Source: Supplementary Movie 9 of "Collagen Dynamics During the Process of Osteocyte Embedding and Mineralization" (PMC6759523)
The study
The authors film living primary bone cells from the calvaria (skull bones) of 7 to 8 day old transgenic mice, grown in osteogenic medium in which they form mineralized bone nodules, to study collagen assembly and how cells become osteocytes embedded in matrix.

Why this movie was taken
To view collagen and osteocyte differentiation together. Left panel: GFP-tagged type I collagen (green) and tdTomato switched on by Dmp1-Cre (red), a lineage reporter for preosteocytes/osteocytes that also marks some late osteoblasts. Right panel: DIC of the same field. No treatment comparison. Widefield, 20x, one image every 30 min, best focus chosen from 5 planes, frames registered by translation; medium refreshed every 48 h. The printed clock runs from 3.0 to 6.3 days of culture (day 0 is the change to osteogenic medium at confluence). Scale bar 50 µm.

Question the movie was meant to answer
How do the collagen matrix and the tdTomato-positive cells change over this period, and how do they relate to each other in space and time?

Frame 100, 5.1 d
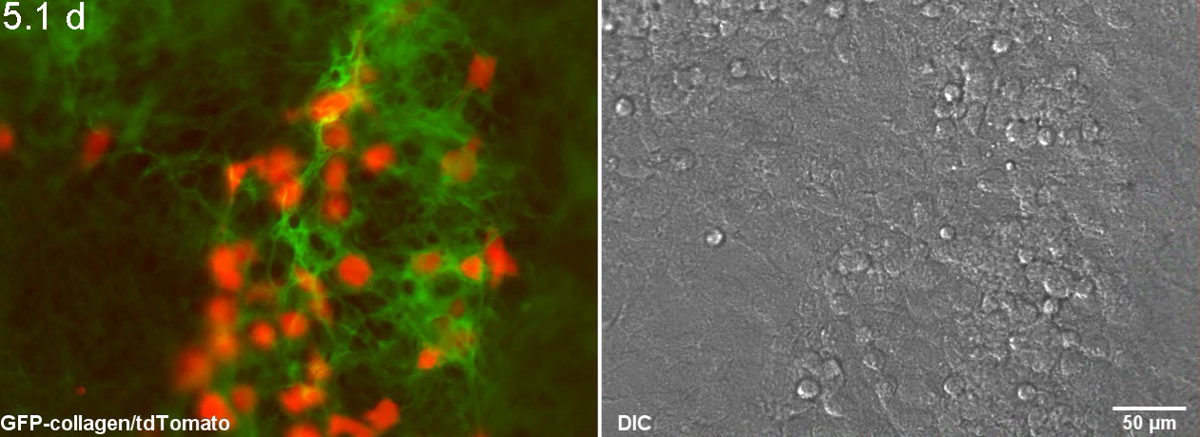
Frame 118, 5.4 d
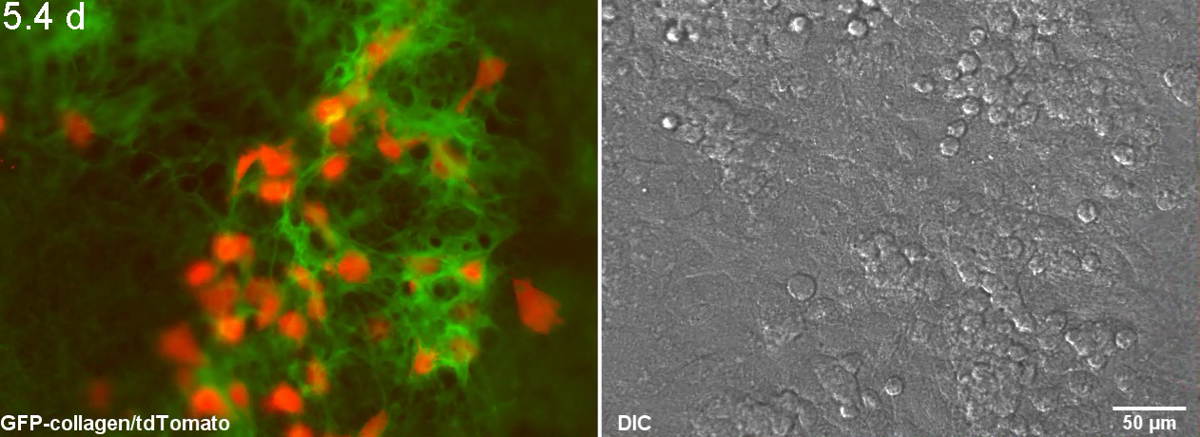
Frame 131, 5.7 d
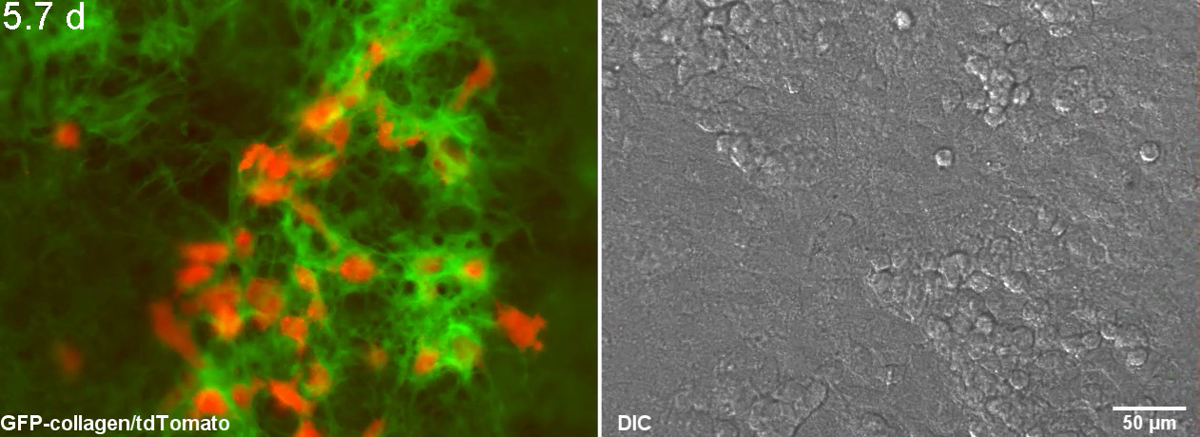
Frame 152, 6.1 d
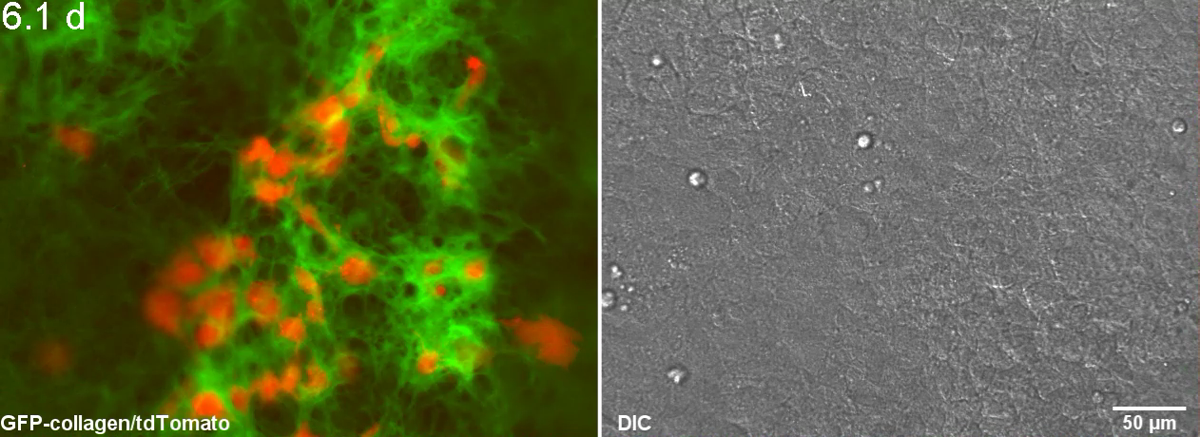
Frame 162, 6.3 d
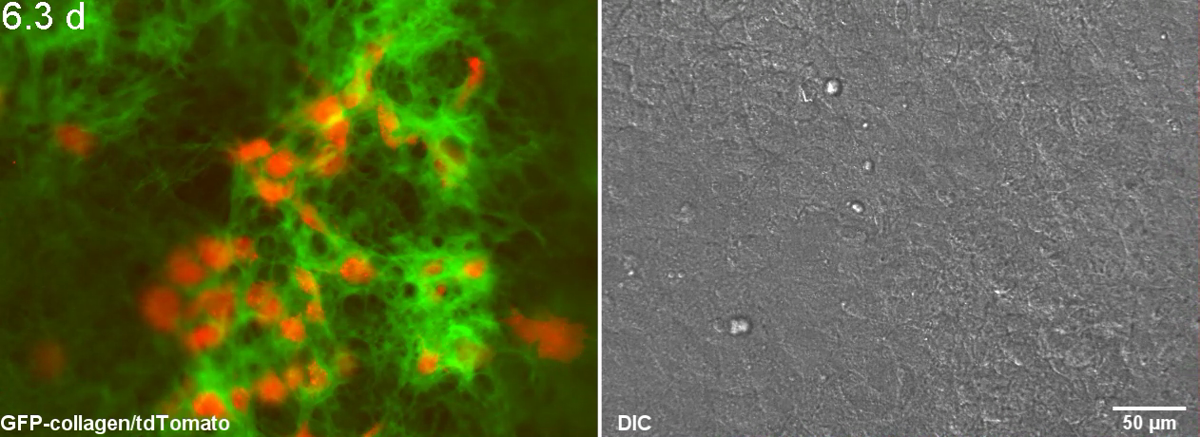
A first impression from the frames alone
Movement almost stops in all regions as cells become granular and the DIC layer flattens. Seen: from about 5.6 d tdTomato cells acquire ragged, punctate outlines. From 5.8 d to the end successive frames are nearly superimposable inside and outside dense collagen. Rounded cells disappear from DIC by 5.9 d, and small refractile bodies appear from about 6.0 d. My notes found parallel slowing and DIC loss in a second field. Known: osteoblast-to-osteocyte transition involves arrest of motility. Inference: arrest shared by collagen-poor flanks suggests a culture-wide change such as maturation, stress, phototoxicity or early death as well as, or instead of, embedding. The DIC change alone could be focus.

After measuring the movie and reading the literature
Bone cells slow together near day six
Around day 5.7 of culture, young bone cells both inside and outside the collagen-rich area slow steeply while the cell layer looks flatter, in 3 of 3 filmed fields that probably come from one run; in the 1 of these fields followed longer, collagen movement partly returned, which speaks against early death, but the cause is untested.

Not tested: viability, dark controls, feeding logs, single-cell speeds and a period test (a check failed; no calls remain). Labelled cells in these fields cannot be followed past 6.3 d. Cause is inference.

The slowing is real. Red-cell change per hour falls from 0.049 at 5.5 d to 0.014 at 6.0 d and 0.008 at 6.25 d, and collagen change falls about five-fold. It is the steep end of a decline that began near day 3.5-4. Flow of red cells falls in dense collagen (1.21 to 0.38 um/h) and outside it (2.84 to 0.60). Rounded cells vanish from DIC over frames 125-138, while the texture stays crisp and becomes more stable, which argues against simple defocus. Arrest is not complete: DIC still changes, and the collagen-poor left flank stabilizes only modestly. The granular look is only partly convincing, because sharpness jumps at about frame 125.

The steep slowing and flattening occur in 3 of 3 fields: this one, Video_10 and Video_1. Shared brightness steps suggest one run, so these are not independent repeats. Video_1 continues to day 16.7. Its collagen change rises from 0.0038 to 0.010 by 6.75 d, about half the earlier level; rounded cells return at 7.2-7.6 d, and the layer flattens again near 8 d. It later mineralizes. Early death is therefore very unlikely, though this rests on one inferred sister field without labelled cells.

Evidence against a general pause is substantial. Video_5 has no day 6 trough (0 of 1) and may share the session. Red cells move after day 6 in 2 of 2 movies (Video_11, Video_14), Video_14 slows at 8 d without recovering, and Video_11 has no trough there. DIC recovery in Video_1 is small, and red motion in this movie did not rebound after the collagen trough at 4.25 d. Recovery starts before the step taken as the medium change.

I prefer a shared, partly reversible culture state laid over maturation (about 45%); maturation alone (about 33%) remains close. Feeding as the cause is about 20%.

The paper reports the slowing as mean velocity (Fig. 5C), links 48 h pulses of collagen and tdTomato to feeding (Fig. S1), and shows flat DIC at 6.0 d without comment (Figs 4A, 5A). I found no discussion of synchrony or recovery in what I read; Figs 2, 3, 6 and 7 were not viewed. Deciding test: track labelled cells past 6.3 d with shifted feeding and unilluminated sister wells.

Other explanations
1. Osteocyte maturation/embedding alone (about 33%; contributes in any case). For: decline from 3.5 d; source velocities 4.8, 1.7, 0.7 um/h; Video_14 slowing at 8 d without recovery; incomplete recovery in Video_1. Against: steep, same-time drop in 3 of 3 fields; red cells outside dense collagen slow too; partial GFP recovery.
2. Transient phototoxic or handling stress (about 13%). For: repeated exposures, refractile bodies, brightness step at 5.58 d just before; strong blue light slows cells (PMC8718804, opened). Against: partial recovery under continued imaging; Video_11 and Video_14 move after 6 d. The needed unilluminated control does not exist here.
3. Early death (about 3%). Against: Video_1, of the apparent same run, regains motion, builds collagen and mineralizes; red signal is retained (63.4 to 65.5). Not tested in the main field itself, and a few refractile bodies may be dead cells.
4. Focus, plane choice or registration (about 6% for the whole finding). Against: crisp texture, rising similarity in both modalities, GFP sharpness stable after frame 125 (1.83-1.96). For: sharpness step at frame 125; a run-wide focus shift could hide raised cells in DIC.
5. Duplicated frames: excluded; uncorrected neighbouring DIC frames correlate only 0.13-0.63.

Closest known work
Nearest opened: PMC6759523 (source). Same cultures and movies; reports slowing by age bins and 48 h pulses of collagen and tdTomato area. Left as new: the same-time steep step in three fields with DIC flattening, and partial GFP recovery in one.
PMC8718804 (opened): motility as a phototoxicity readout, slower at high blue light; PC3 cancer cells over 24 h, no nodules or recovery cycle.
Abstracts only, not opened: PMC4420268 (PTH raises bone cell motility and loss of mature osteocyte phenotype; hormone treatment, no spontaneous pause); PMC3765403 (Dmp1-labelled cells migrate from bone chips; plasticity); PMC12293852 (ascorbic acid half-life about 24 h versus stable 2-phospho form; the source used a stable form in imaging, which weakens ascorbate depletion).
A search on medium-dependent collective arrest could not run (call limit), so absence from print is not established.

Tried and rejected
Failed and not rerun (no calls left): per-cell tracking, puncta counts, 48 h period fit; first block-matching script printed nothing. No single-cell speeds, cell counts or period statistics are claimed. Uncorrected DIC correlation suggested full decorrelation within 8-16 frames even late; this was largely jitter and drift of the DIC panel (a debris mark drifts by up to about 13 px), and after shift search the late layer is clearly more stable. Early death rejected through Video_1, an inferred sister field. Triggering of recovery by medium change not supported: recovery starts about 0.3 d before the step. A session-wide pause is not supported if Video_5 belongs to the same session.

